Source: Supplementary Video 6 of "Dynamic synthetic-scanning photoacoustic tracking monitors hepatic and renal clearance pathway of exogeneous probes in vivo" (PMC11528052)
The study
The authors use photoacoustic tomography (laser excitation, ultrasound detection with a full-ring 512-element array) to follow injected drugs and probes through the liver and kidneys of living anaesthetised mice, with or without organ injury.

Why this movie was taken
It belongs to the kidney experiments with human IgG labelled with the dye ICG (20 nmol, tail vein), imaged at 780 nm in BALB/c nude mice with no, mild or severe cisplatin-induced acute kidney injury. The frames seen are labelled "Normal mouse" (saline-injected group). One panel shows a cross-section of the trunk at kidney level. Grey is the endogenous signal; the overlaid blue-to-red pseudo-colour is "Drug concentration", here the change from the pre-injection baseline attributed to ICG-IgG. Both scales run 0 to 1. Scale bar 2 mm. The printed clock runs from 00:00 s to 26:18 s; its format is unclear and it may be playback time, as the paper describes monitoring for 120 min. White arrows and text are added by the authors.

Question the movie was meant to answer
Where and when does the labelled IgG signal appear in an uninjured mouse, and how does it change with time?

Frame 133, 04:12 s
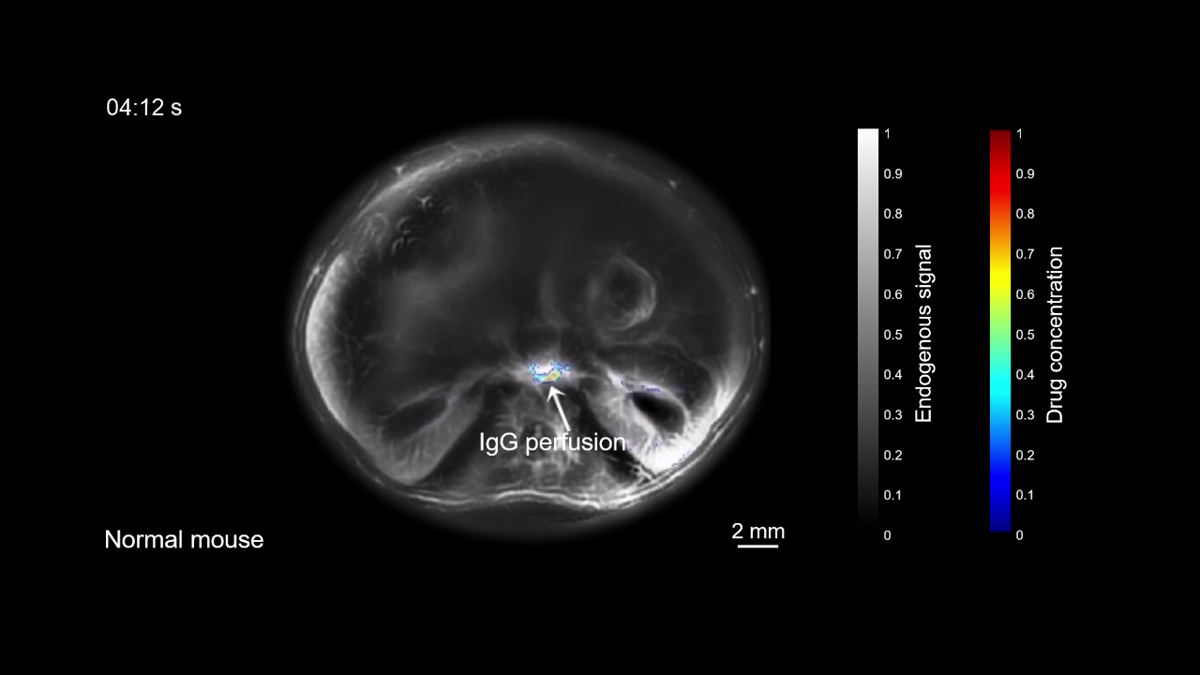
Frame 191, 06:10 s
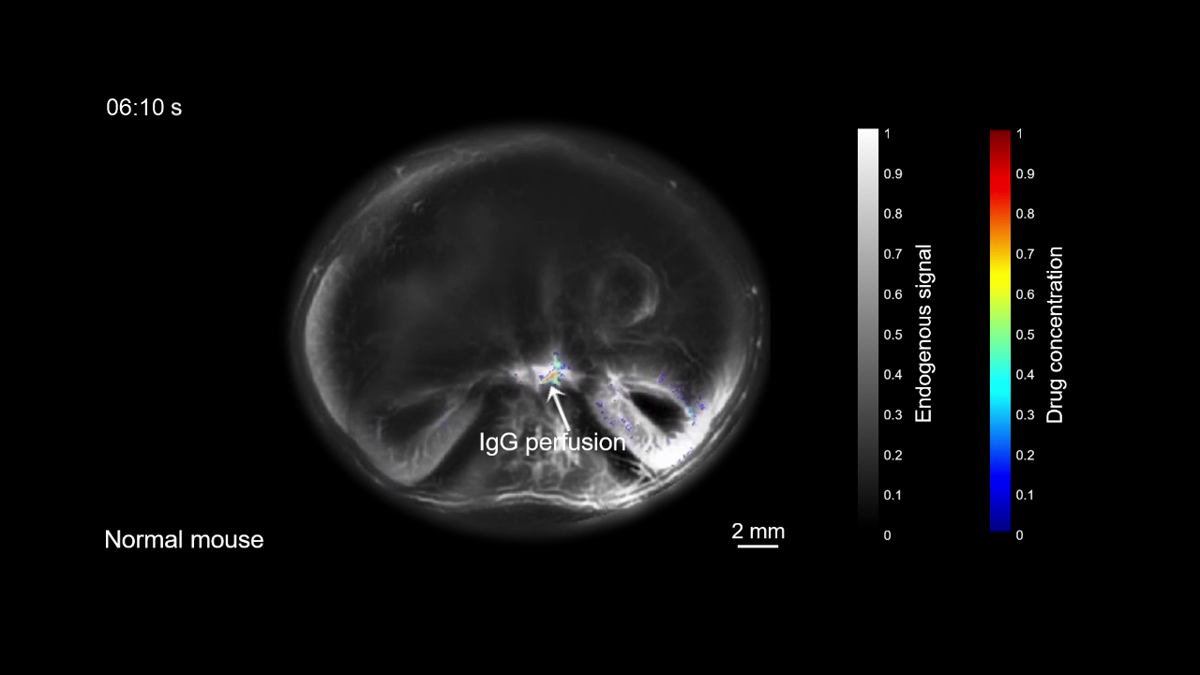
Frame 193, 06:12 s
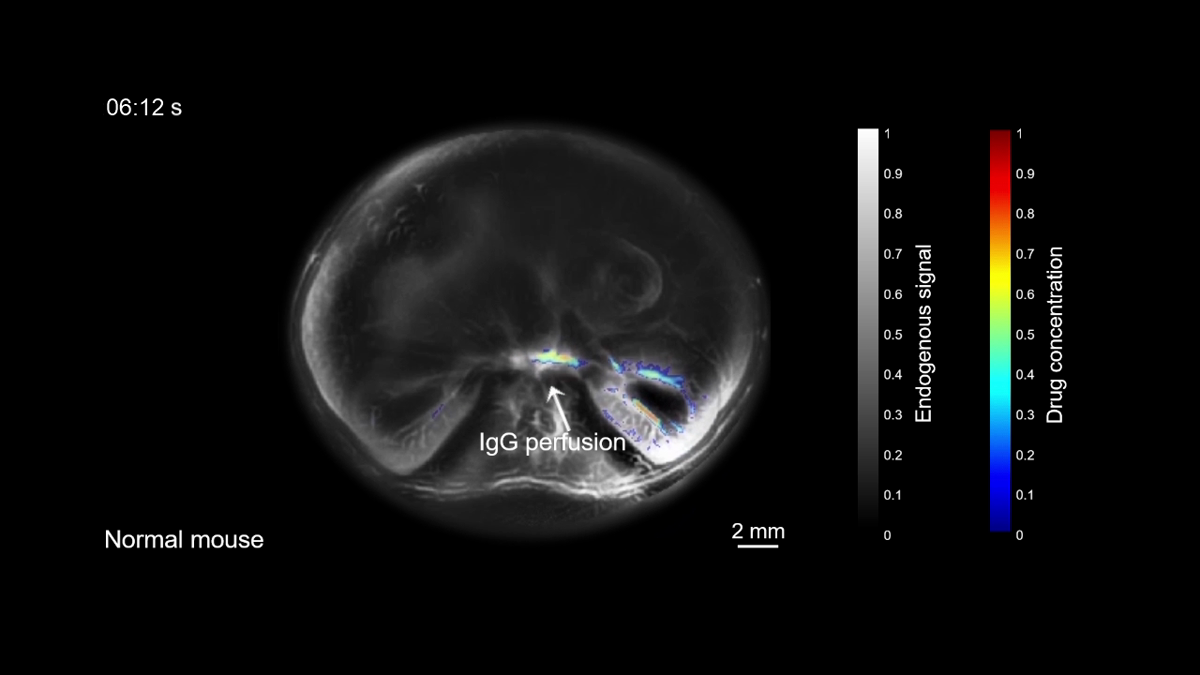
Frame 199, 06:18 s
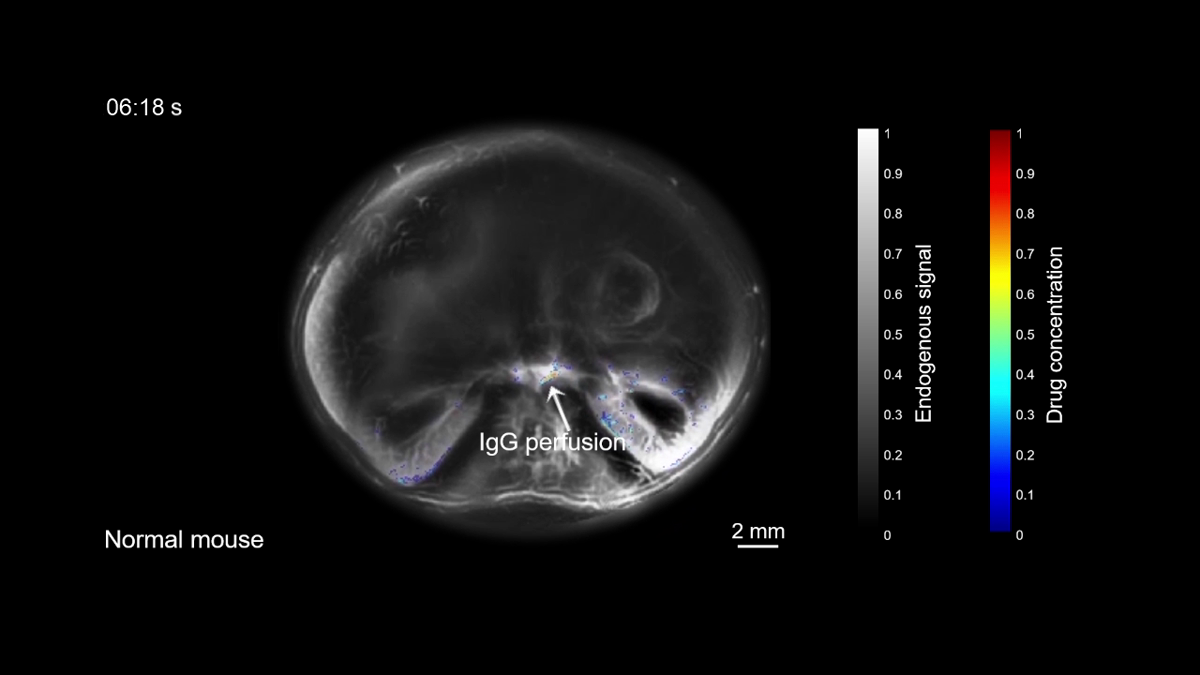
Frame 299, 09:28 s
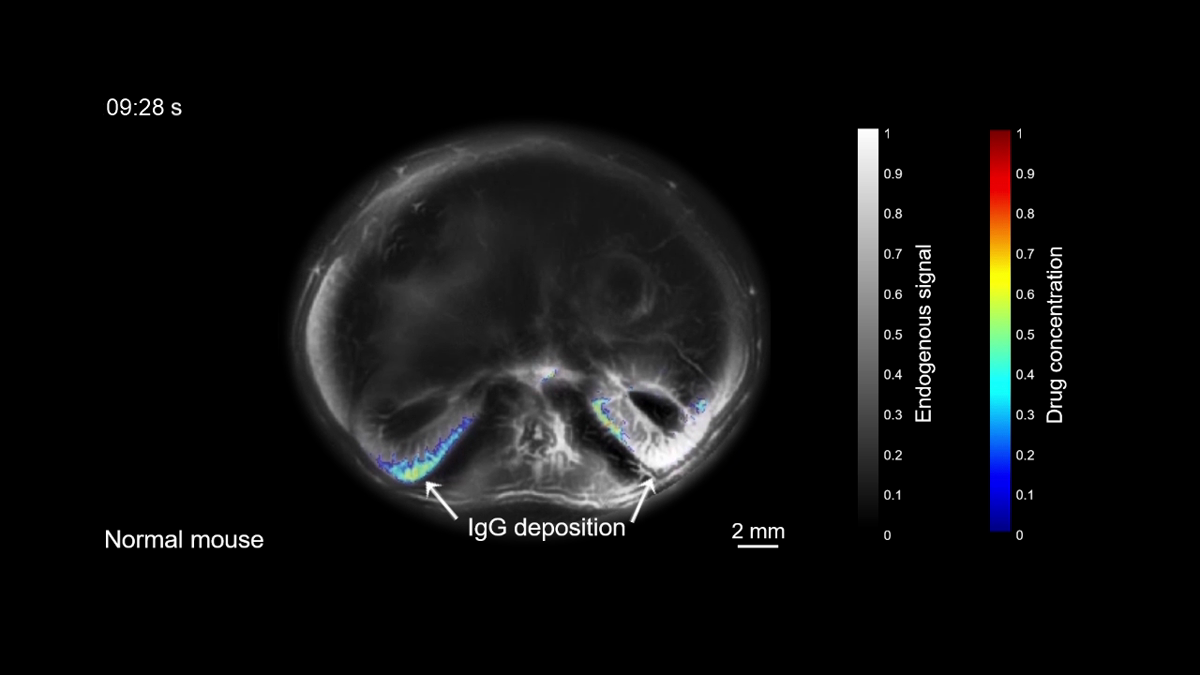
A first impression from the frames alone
The endogenous anatomy appears to change at about the time the cortical band appears. Seen: compared with resting baseline (frame 69), frame 229 shows a clearer blood-rich stalk from the great vessels to the vertebra, darker muscle beside it and sharper gaps next to the kidneys. These differences persist in later resting images. Text covers the vertebra in frames 92 to 206, so the exact onset is uncertain. Inference: a lasting head-to-tail slip of the imaging plane would show different cortex against an old baseline and could create or enlarge the apparent deposition. The earlier in-plane check (within about 0.1 mm) does not test this. A real physiological change, or dye adding to the live grey image, is the alternative.

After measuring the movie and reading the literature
Spine changes gradually with dye; no sudden slip
In one normal mouse the spine and muscle in the grey picture change smoothly, beginning before the kidney colour and partly fading afterwards, which fits passing dye better than a sudden shift of the imaging plane, although a slow shift cannot be excluded from a single slice.

The reader feared that the mouse slid along its axis as the kidney band appeared, so that old baseline was subtracted from new cortex. The decisive tests, a second wavelength or a neighbouring slice, do not exist in these data. I could ask only whether vertebra and muscle behave like a slip.

In the normal mouse (one movie) they do change. Vertebral similarity to baseline falls from 0.994 to about 0.90 by frames 281-290 and recovers to 0.953. Nothing sudden happens at 07:12: a before/after test that detects breaths finds only background at frame 217, and the text-free strip is already changing at 137-191. So the observation stands, but its timing as a lasting step does not.

The form is more like a tracer than a shift. Muscle tissue peaks with the left cortical band and falls back by 405-418; the vertebra peaks later and decays slowly; great-vessel colour precedes both. Edge gradients explain 2% of the difference, against 94% for a simulated shift, and it does not resemble breath displacement. At the frame-301 breath the small drift largely resets while the vertebral change and left band persist. Later the vertebral component is 0.79 when the left band has gone.

Several results go the other way. Raw vertebral grey never exceeds baseline; it stands out because skin, gut and muscle dim by 8-20%, and only 58% of the gain-corrected change is positive. Muscle and medulla end below baseline, which added dye cannot do. Of two further movies measured, the severe-injury mouse repeats the time course, but there the difference partly resembles breathing (0.30-0.37), is fast near band onset, and comes with lasting drift. I therefore claim no absence of slip in that animal. Video 4 did not repeat it and is spoiled by its label.

My best account, at 60%, is ordinary: the grey layer is the enhanced photoacoustic image, so circulating dye changes it wherever blood goes, with general dimming on top. Slip making or enlarging the band is about 18%: a sudden slip is contradicted in one movie, a slow one is untested. Haemodynamic change is about 15%.

Two cautions follow. The pre-injection breath carries no colour although later ones do, so the blank baseline is not a motion control, and right-kidney colour is breath-sensitive. Fig. 1i and the Video 4 clock agree in seconds, so this movie's 'deposition' may be early transit (inference). Fig. 4 plots only kidney. Nearest known work is fast MSOT of dye in mouse cross-sections, which does not treat the spine in the passages read.

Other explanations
Slip of the imaging plane that creates or enlarges the band (about 18%). A sudden one at 07:12 is contradicted in Video 6 (0 steps found; positive control passed). A slow through-plane drift unlike breathing is untested; the 0.04 mm in-plane drift growing from frame ~137 and all the Video 7 counter-evidence above favour some motion. Against it making the left band: at 430-460 PC1 is still 0.79 but the left band is 86 px, and breaths at 193 and 301 colour 0 and 76 px in the left kidney while painting 840 and 472 px in the right. The right-kidney overlay is therefore much more open to motion than the left.

Haemodynamic response - volume, oxygenation, temperature (about 15%). For: signal below baseline late. Not separable at 780 nm.

Display scaling or light absorption as main cause (about 7%). For: 8-20% dimming of skin, gut and muscle. Against: patterned change remains after gain correction.

Text/overlay contamination: caused the unmasked fall at 87-211, masked; it defeats Video 4.

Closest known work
Nearest opened: PMC3266258, MSOT of ICG and IRDye800 in mouse cross-sections at 10 frames/s: signal rises on injection, breathing oscillates on it, cortex precedes pelvis, PCA isolates dye. Left as new: a vertebral/muscle time course in the grey layer of an ICG-IgG movie, in 2 mice, with absorber unproven.
PMC5909364 (opened): 780 nm PA after ICG, examined organs peak within about 30 s then decay; no spine.
PMC10136448 (opened): human DCE-MRI, vertebral marrow enhances after aorta; other species and modality.
PMC5686959 (opened): rat lumbar marrow DCE-MRI.
PMC5974565 (opened): breathing in tomographic sections; no plane-slip test in the returned passage.
PMC7250811: abstract only.

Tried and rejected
Unmasked correlations over 87-211 (text label). Raw vertebral brightness (no rise above baseline). Testing the band directly in grey (opaque colour). Plane-matched pre-injection baseline (only one breath, one slice). Video 4 as third animal: mean correlation fell to 0.30 at 210-280 under the 'AA' label and then declined to about 0.77 without recovery; not usable. Step and breath tests in Video 7 came out against a no-slip claim there, so that claim is limited to Video 6. Mottled flash at 603-605 not pursued.

